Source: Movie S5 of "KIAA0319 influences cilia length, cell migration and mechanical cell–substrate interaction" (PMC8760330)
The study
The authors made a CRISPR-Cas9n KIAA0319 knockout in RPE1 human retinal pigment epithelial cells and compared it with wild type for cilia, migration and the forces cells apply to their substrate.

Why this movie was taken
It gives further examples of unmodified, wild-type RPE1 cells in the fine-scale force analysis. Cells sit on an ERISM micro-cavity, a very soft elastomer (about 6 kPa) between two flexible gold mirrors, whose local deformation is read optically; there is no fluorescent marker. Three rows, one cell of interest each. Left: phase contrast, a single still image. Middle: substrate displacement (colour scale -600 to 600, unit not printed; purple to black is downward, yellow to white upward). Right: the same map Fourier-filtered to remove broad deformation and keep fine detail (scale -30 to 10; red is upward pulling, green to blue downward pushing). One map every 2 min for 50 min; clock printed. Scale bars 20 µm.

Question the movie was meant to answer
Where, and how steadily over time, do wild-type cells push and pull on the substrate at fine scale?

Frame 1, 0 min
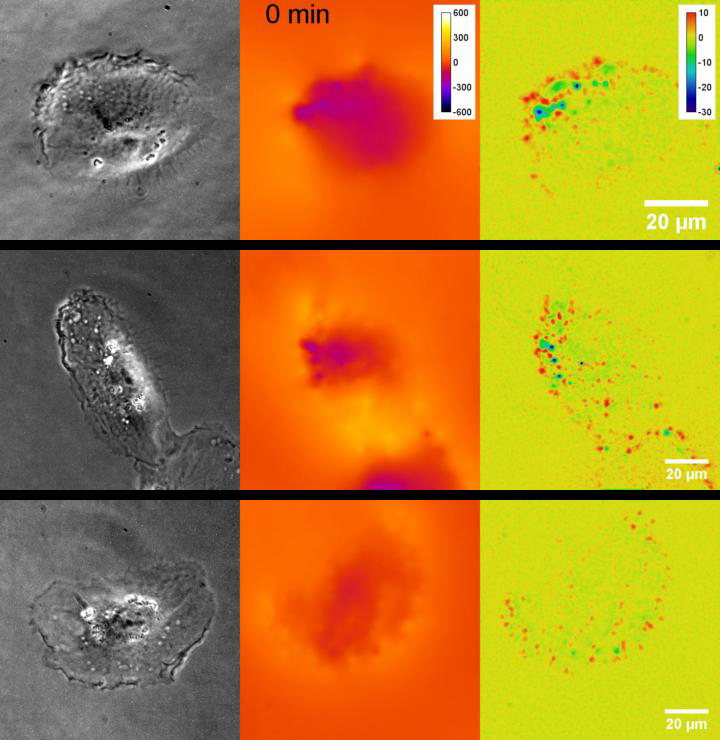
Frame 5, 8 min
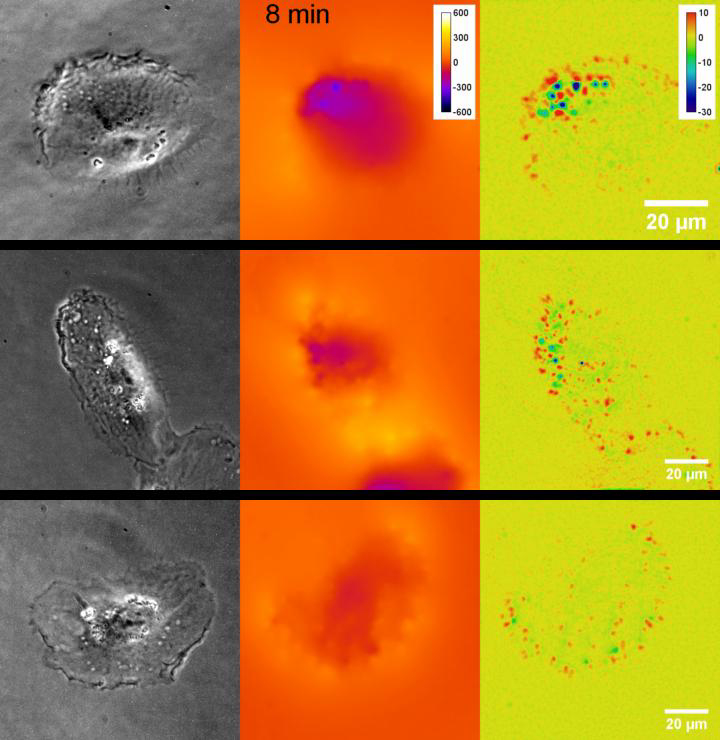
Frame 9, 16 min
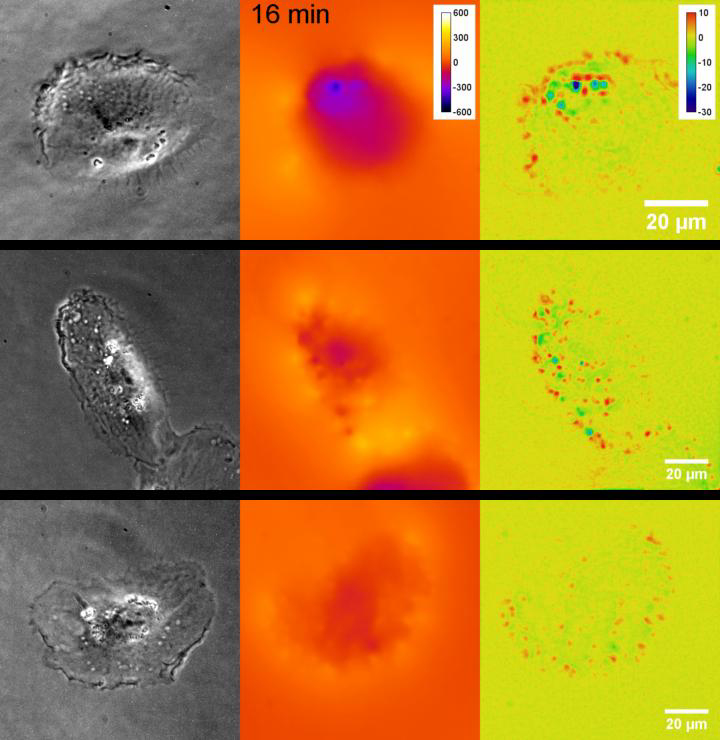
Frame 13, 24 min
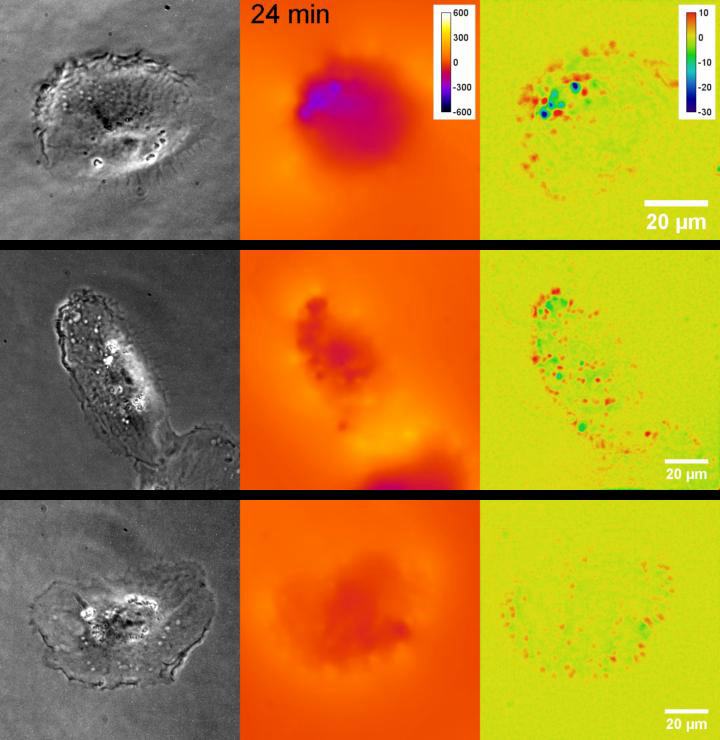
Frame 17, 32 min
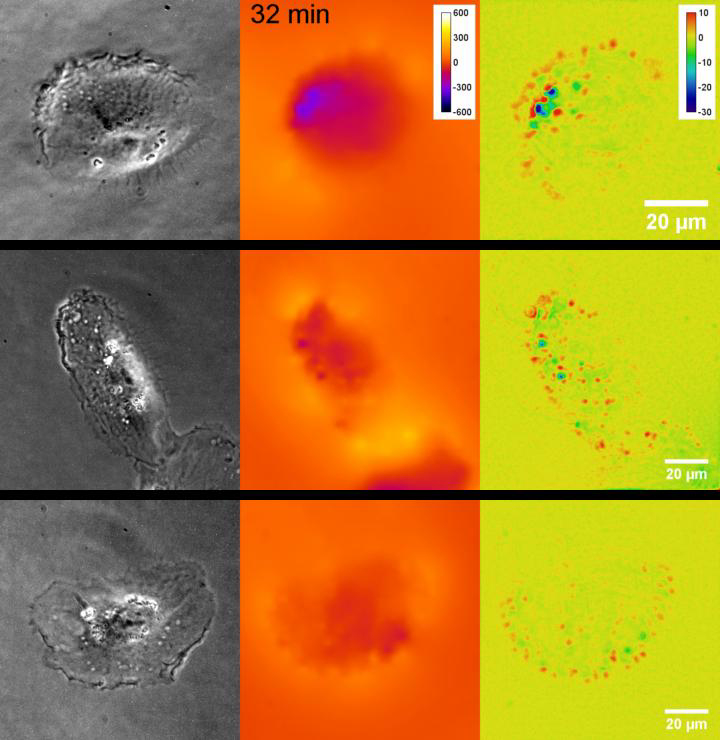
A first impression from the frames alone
Edge advance appears to switch sectors along with pushing. By eye, the pulls along the ruffled margin move outward while the row of pits sits behind them (roughly 0-28 min), then nearly stall once that row fades. The corner pulls hardly move until the pit cluster appears at 24 min, then advance by several µm to 50 min. The notes record both advances but not this timing. Inference: local pushing sites may license or accompany advance of the membrane sector ahead of them, rather than the whole front advancing together. Counter-evidence: the corner also pushed at 0-8 min without obvious advance. With only two sectors in one cell, this is a hypothesis.

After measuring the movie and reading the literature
Cell front turns; pushing spots shift too
In one migrating cell the advancing part of the edge moved from the top to the left corner over 50 minutes and the spots that push into the substrate shifted the same way, but edge without pushing spots also advanced, so there is no good evidence that pushing permits the advance.

In one wild-type cell the advancing part of the edge changed sides. I turned the filtered map back into signed displacement and followed the outermost pulls in angular sectors. The top margin moved out until about 30 min, then gained only 0.0-0.3 µm in 28-40 min. The left corner crept at first and gained 4-5 µm after 24 min. Drift does not explain this, and the last outline resembles the stained actin and vinculin margin. This handover is seen in 1 cell, once.

The pushing sites shifted the same way: the row behind the top margin faded by about 24 min and a compact cluster formed at the corner. Single pits hardly moved; the rim ahead was faster than the pit for 7 of 8 tracked pits in this cell, but for only 4 of 7 in the second cell.

The proposed link, that pushing licenses the edge ahead of it, is not supported. Top sectors gained 1.6-2.4 µm after their pits were gone. A top sector without pits gained 5.8 µm and left sectors with almost none gained 2.7-4.7 µm. The corner held strong pits for the first 24 min while one of its two sectors moved 0.8 µm. Within-sector coupling exceeded shuffles in 1 of 6 cells, and there it vanished with other centres and thresholds. Tracking was poor in some of the other cells, so their silence is weak evidence.

My own preferred reading did not pass its direct test either. If the front turns and podosome-like structures are rebuilt behind it, pits should be born where the edge advances and die where it stalls. In this cell 6 births and 9 deaths showed no significant link with local advance, and the pits that died lay behind edge that kept moving. The numbers are small. I keep a turning front with relocating podosomes at about 50%, because push and advance do shift together and because this is how podosomes are described in migrating myeloid cells (PMC3037472; PMC1885947). Coincidence of independent events is close behind, at about 35%.

The mean direction of pushing swung 2-6 min before the mean direction of advance at two of three choices of centre. Unrelated random walks match that well in a tenth of draws, so it cannot order cause and effect.

The source paper identifies the pits as actin dots ringed by vinculin pulls, and Fig. S6 shows this cell's end state; in the passages and figures read (also) nothing relates them to edge advance. Cause and mechanism are untested. An answer needs many turning cells with an edge marker.

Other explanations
1. Independent events that coincide in one cell (edge fluctuation plus podosome turnover). For: one sweep; births and deaths not tied to local advance in 3 of 3 cells tested; no coupling in 5 of 6 cells; Movie 3 ruffles cycle at pit-bearing and pit-free margins alike (a check kymographs). Against: push and advance move the same way in cell 1. About 35%.
2. Local licensing by pushing (first reader). For: within-sector r = 0.30 in cell 1 against a shuffle 97.5% limit of 0.23; late-minus-early rate against push change, rho 0.36-0.81, p below 0.05 in only about half of 18 settings; push angle earlier by the sweep fits. Against: r 0.14 and -0.03 with other thresholds and centres; pit-free sectors advance; corner pits precede its main advance by over 20 min; 5 of 6 cells null (r -0.01 to 0.09); in Movie 3 sectors with push 102 and 141 moved -1.4 and +0.9 µm while pit-free bottom sectors moved about 4 µm (near panel edge, noisy). About 10%.
3. Artefact (drift, filter side-lobes, stepwise new adhesions read as motion). Drift excluded; side-lobes cannot explain the top or left rims far from pits; the last contour resembles the stained margin. Part of the advance is new outer adhesion sites replacing old, a step at 20-24 min in sector 277. About 5%.

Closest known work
Nearest: PMC3037472 (opened): in migrating dendritic cells, macrophages and osteoclasts new podosomes form at the front of the cluster as the edge protrudes, rear ones disassemble. Same: pits relocating with the active front. Differs: myeloid cells, no push map, no sector timing. Left as new: one example in an RPE1 cell of podosome-like push relocating during a change of front, with push seen to be unnecessary for advance of some sectors.
PMC1885947 (opened): WIP-null dendritic cells lose podosomes and a single stable front; podosomes said to stabilise the edge in the direction of movement. Differs: no force measurement.
PMC6705860 (opened): microglia, biased ruffles seem to set a turn; dorsal waves precede body movement by about 1.2 min. Differs: not podosomes or push.
PMC9189428 (abstract opening only): monocyte podosome tractions and cell-wide indentation.
PMC8760330 (source, opened): pits and oscillation, not this timing.

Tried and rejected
First tracker (median radius, threshold 3) jumped between inner and outer pulls; replaced by 80th percentile plus median filter. Sector 247 at 34-36 min and sector 157 at 0 min remained tracking errors. Lagged two-way correlations weak and dependent on centre and threshold. Angle-sweep lag: high r, unremarkable against random walks. Birth/death test: negative. First Movie 3 values of exactly 0.0 came from panel-edge pixels; repeated with edge masked. Implausible rim jumps (-19, +18, -25 µm) in cell 3 and a KO cell are tracking failures, so nulls in those cells are weak evidence. KO cell 3 excluded for ring-like patterns. Two scripts stopped part-way; printed parts used, rest rerun in a check.

